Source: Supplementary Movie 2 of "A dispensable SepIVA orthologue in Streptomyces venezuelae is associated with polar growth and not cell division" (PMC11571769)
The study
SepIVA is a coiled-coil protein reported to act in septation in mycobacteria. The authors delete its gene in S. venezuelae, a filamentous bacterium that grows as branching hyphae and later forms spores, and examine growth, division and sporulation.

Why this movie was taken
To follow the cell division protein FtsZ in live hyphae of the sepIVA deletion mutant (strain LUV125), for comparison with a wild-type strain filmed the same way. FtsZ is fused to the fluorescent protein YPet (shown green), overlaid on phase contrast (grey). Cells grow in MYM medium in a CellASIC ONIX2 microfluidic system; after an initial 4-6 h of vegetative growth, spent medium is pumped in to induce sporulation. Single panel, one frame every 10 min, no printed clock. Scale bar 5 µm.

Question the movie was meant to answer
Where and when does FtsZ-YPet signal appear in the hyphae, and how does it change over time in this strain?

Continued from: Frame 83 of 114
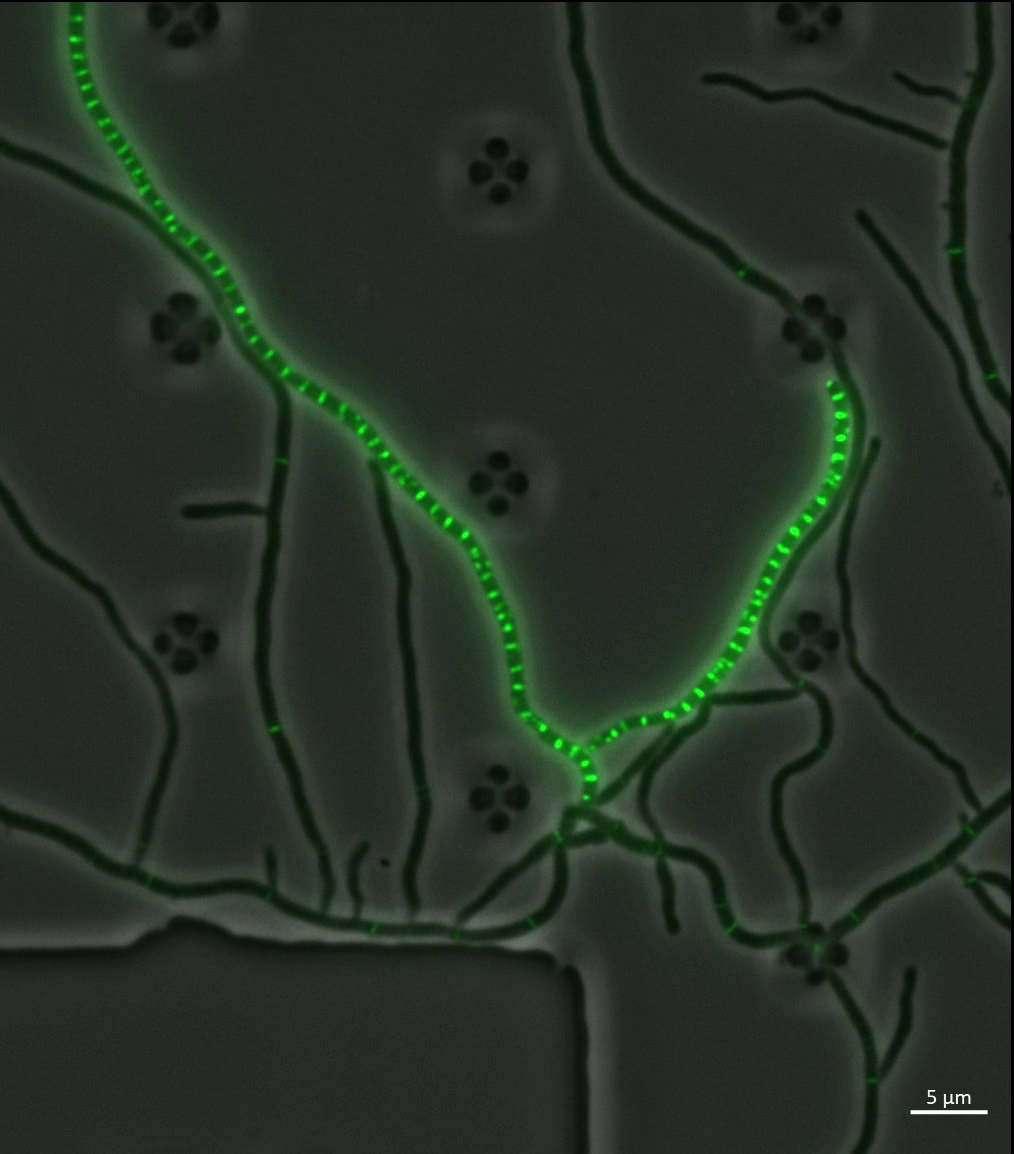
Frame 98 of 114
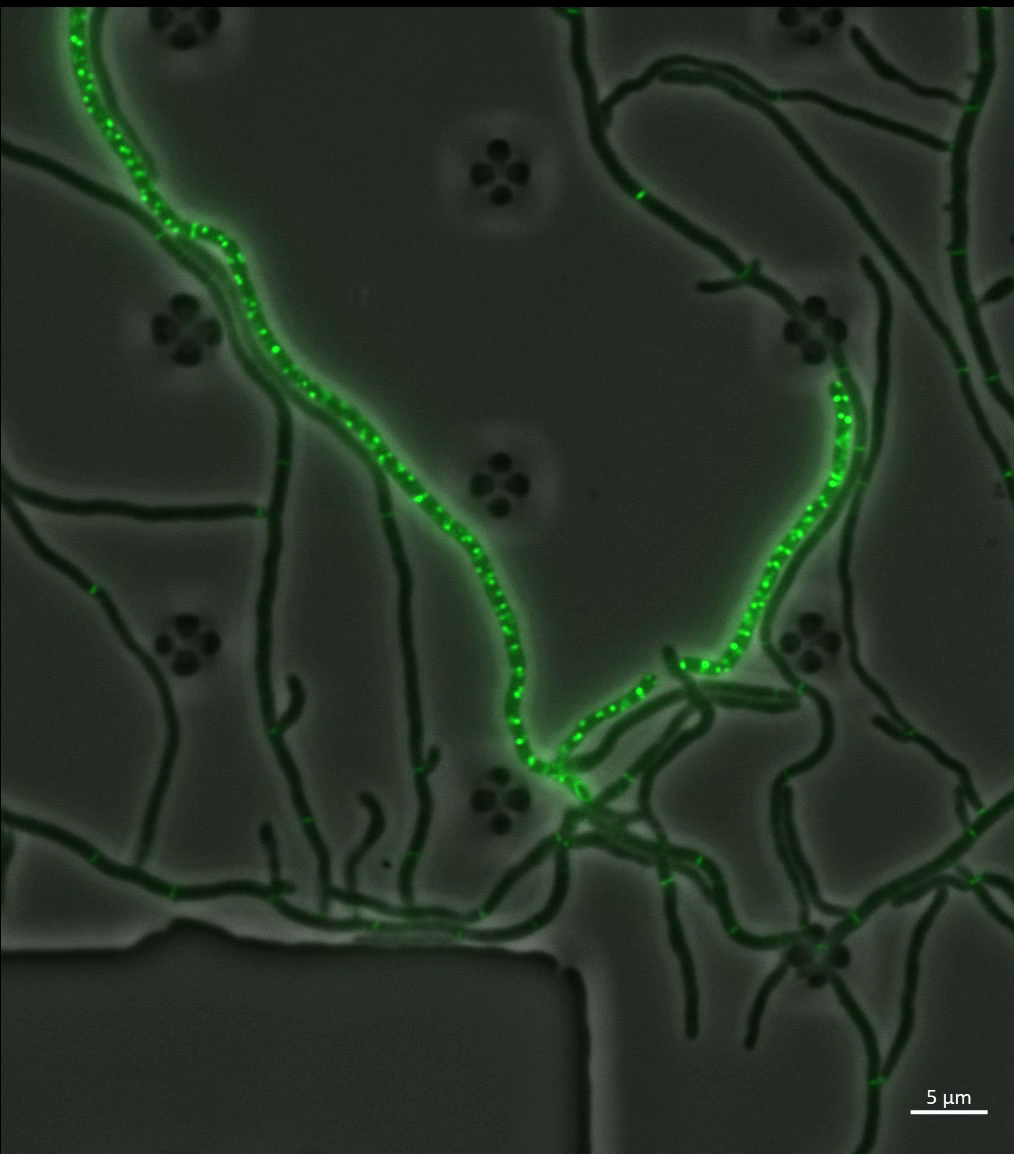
The two sporulating hyphae are dismantling their Z-ladders. Ordered cross-bands persist for about 20 min, then by 40 min FtsZ-YPet breaks into uneven, often off-axis foci, with a hazier signal between them. This supports the earlier guess that split sites marked disassembly, in which FtsZ leaves the septa and partly returns to the cytoplasm. The ladders broke up a little over 2 h after their first bands, close to the roughly 2 h after which wild-type Z-rings disassemble in other work (PMC8748795).

Vegetative hyphae growing against the older ladder-bearing hypha probably cause its new kink, and its basal stretch beside the bend swings over as another tip advances between the two sporulating hyphae. In the last 10-20 min the side branch parts where a hyphal tip pushes across it. Both broken pieces keep their FtsZ-YPet, so septa have probably sealed the compartments, and one may have separated there. The compartment nearest the bend now shows FtsZ mainly around its edge, for reasons the movie does not show. Rounded spores are not yet visible, so normal completion remains unproven.

Elsewhere, vegetative hyphae extend and form single rings but no new ladders. Three new branches emerge beside existing rings, further supporting that link.

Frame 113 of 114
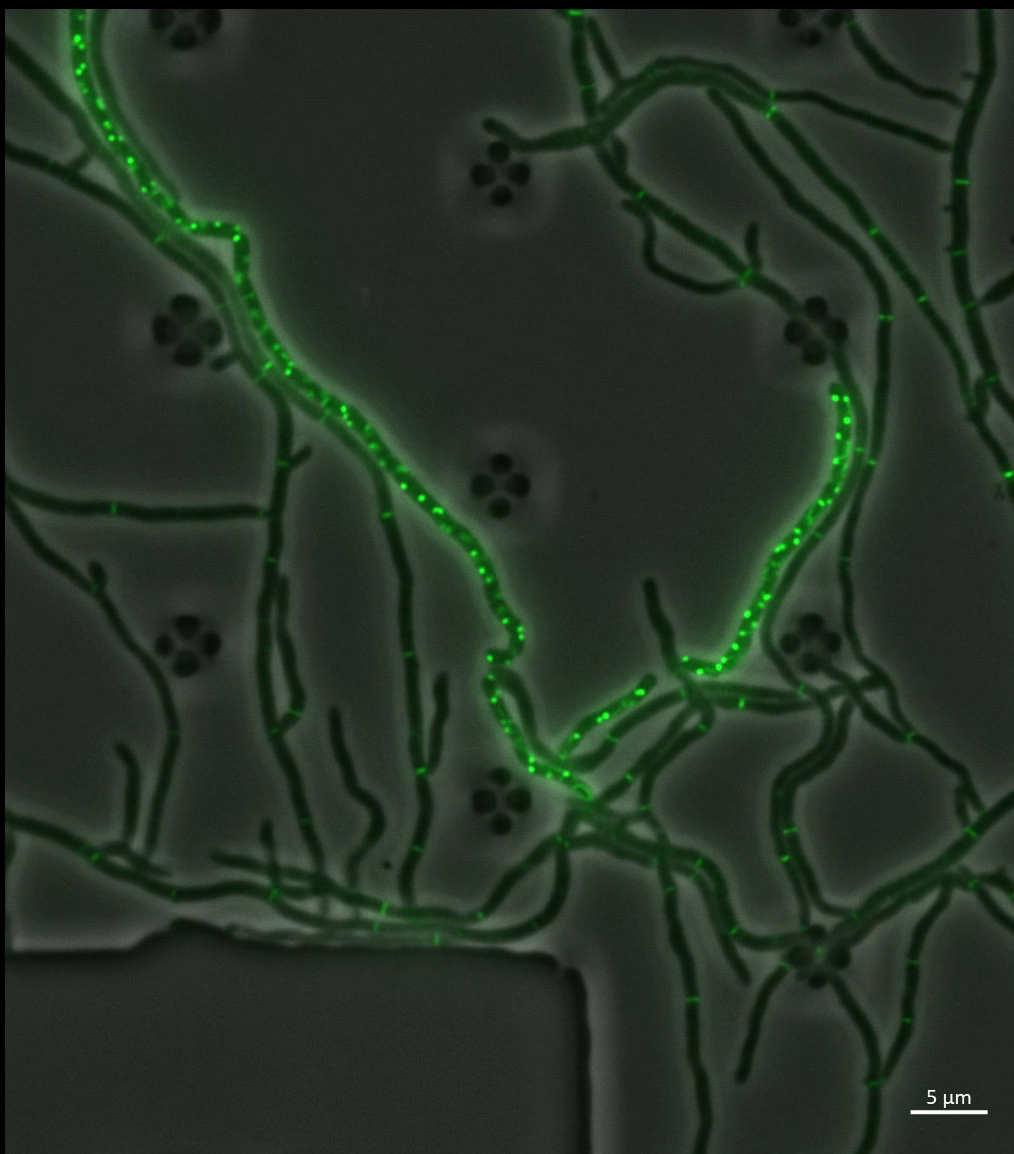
The two sporulating hyphae are no longer extending or building rings, but their FtsZ has not cleared. Over about 80 min the haze between sites in the older one falls by roughly a third to a half, while small, bright FtsZ-YPet foci persist along both filaments. The foci are probably remnants trapped inside sealed prespores, and the haze may be lost through degradation; bleaching could contribute, although the foci dim far less. The paper's companion FtsZ-YPet movie, probably the wild type, also keeps fading foci for more than 2 h after its ladders break up, so their persistence alone does not point to loss of SepIVA.

A vegetative tip near the bend turns along the older ladder-bearing hypha and advances about 8 µm. In the last 30 min that hypha buckles sharply at the tip, probably because the growing tip pushes on it. Its older kink also becomes more angular. Folding this tight suggests hinges at septa, and the filament may be starting to part there, but a clear gap is not resolved and distinct rounded spores are still not seen.

The other hyphae remain vegetative, adding branches and isolated rings but no ladders. If this is the mutant, ring and ladder assembly proceed without SepIVA, but spore maturation remains unresolved.

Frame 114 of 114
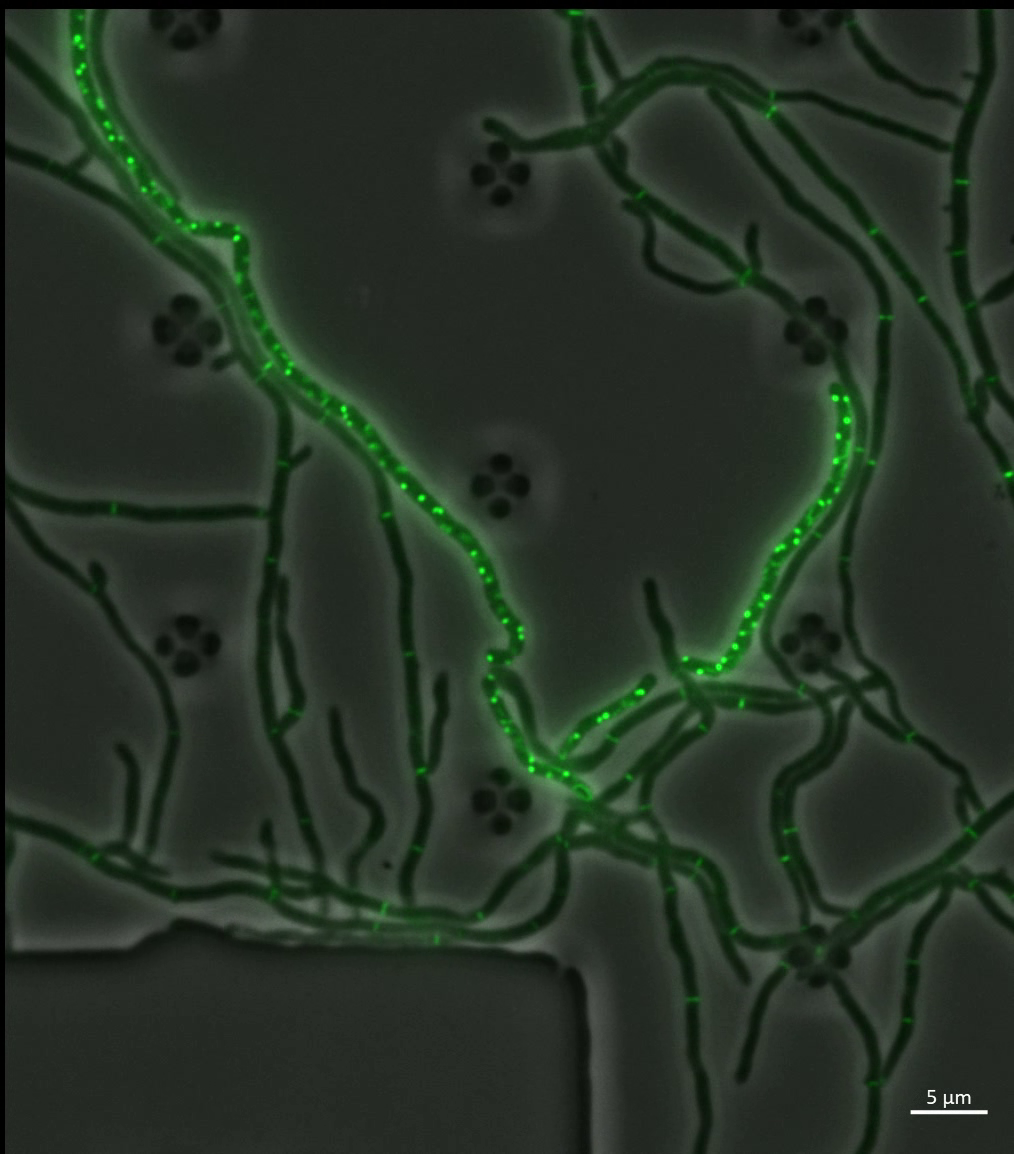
This frame holds the same exposure as the previous one, as happens throughout the file, so no biological time passes and the stillness should not be read as growth arrest. A vegetative branch that added about 14 µm in 50 min would move nearly 3 µm in a real 10 min step, yet every tip is unmoved, including the one pressing on the buckled ladder-bearing hypha. The pair therefore says nothing about FtsZ stability.

The recording ends, after about 9.2 h, with two developmental states side by side: vegetative hyphae with isolated FtsZ rings, and two sporulating filaments that keep bright FtsZ foci where ladders once stood. If this is the mutant, SepIVA is not needed to assemble either ring type. The companion FtsZ-YPet movie, probably the wild type, shows the same sequence with a similar ring spacing, so no gross FtsZ defect is evident. Subtle effects on timing or clearance need many more hyphae in each strain, and finished spores are never seen here.

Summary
A *Streptomyces* hypha grows at its tips, and FtsZ divides it in two ways: isolated rings build vegetative cross-walls, while ladders of rings cut sporulating hyphae into prespores. The file holds each exposure for two frames, so times here count distinct exposures at 10 min. The hypha extended from both ends, assembled its first ring at about 0.5 h and branched from about 1.3 h. Through about 4.3 h it made only isolated rings, initially 8–15 µm apart, in a widening mycelium. By 5 h, FtsZ-YPet was rising in two connected branches. By 5.8 h both carried ladders with rings about 1.25 µm apart, and the visible tip of one had stopped growing, probably under WhiA/WhiB control as known from other work. The rings sharpened until about 6.7 h, then broke into uneven foci by about 7.3 h, a little over 2 h after the first bands; wild-type Z-rings disassemble after about 2 h in other work (PMC8748795). One ladder-bearing branch parted near 7.8 h, with both pieces keeping FtsZ-YPet, so septa had probably sealed them. Foci persisted to the end (about 9.2 h), while neighbouring hyphae stayed vegetative. No rounded spores appeared.

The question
FtsZ-YPet begins dim and diffuse (frame 1), then forms isolated rings in older walls behind the tips (frames 9–64); some relocate before settling, and settled rings fade to thin, lasting bands. In two branches it rises sharply, and bands that at first shift lock into ladders within about 50 min (frames 64–73). These sharpen in place (frame 83), then break into foci that persist (frames 91–114). The movie answers where and when clearly for this one mycelium. It answers only partly for the strain: just two connected hyphae sporulate, and the mutant identity is likely rather than certain. The paper's companion FtsZ-YPet movie, probably the wild type, shows the same sequence, with ladder rings about 1.2 µm apart that last a similar time. Whichever of the two is the mutant, both ring types assemble without SepIVA; small effects on timing or spacing need many more hyphae.

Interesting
1. Some vegetative FtsZ structures shift up to about 10 µm tipward, in small steps over about 70 min, before settling (frames 27–61). Division sites may be chosen by a mobile, turning-over FtsZ assembly. The smooth track makes unrelated rings unlikely, though not excluded, and the companion movie shows shorter shifts of the same kind, so this is probably normal behaviour. Imaging every few seconds to a minute, with photobleaching recovery and a septum-wall label, would test it.

2. Two connected branches sporulate while neighbours in the same medium keep growing (frames 73–114). The ladder stops at a ring already present at the base of the first branch, so commitment may be set per compartment, with cross-walls limiting its spread. In other work, ladders form within a tip compartment, and a mutant lacking cross-walls forms them throughout the mycelium (PMC8748795). The difference in fate is clear; the cause here is a guess. A sporulation-promoter reporter combined with a membrane dye would show whether activation stops at cross-walls.

3. FtsZ-YPet foci outlast the ladders by nearly 2 h, without visible rounded spores (frames 91–114). FtsZ may be cleared slowly from sealed prespores, or the fusion may leave stable aggregates. The companion movie also keeps fading foci for more than 2 h, so persistence is not by itself a sign of losing SepIVA; unmatched display settings prevent comparing clearance rates. Longer movies of wild type, mutant and complemented strain, with membrane and wall dyes and an untagged FtsZ control, would separate these.

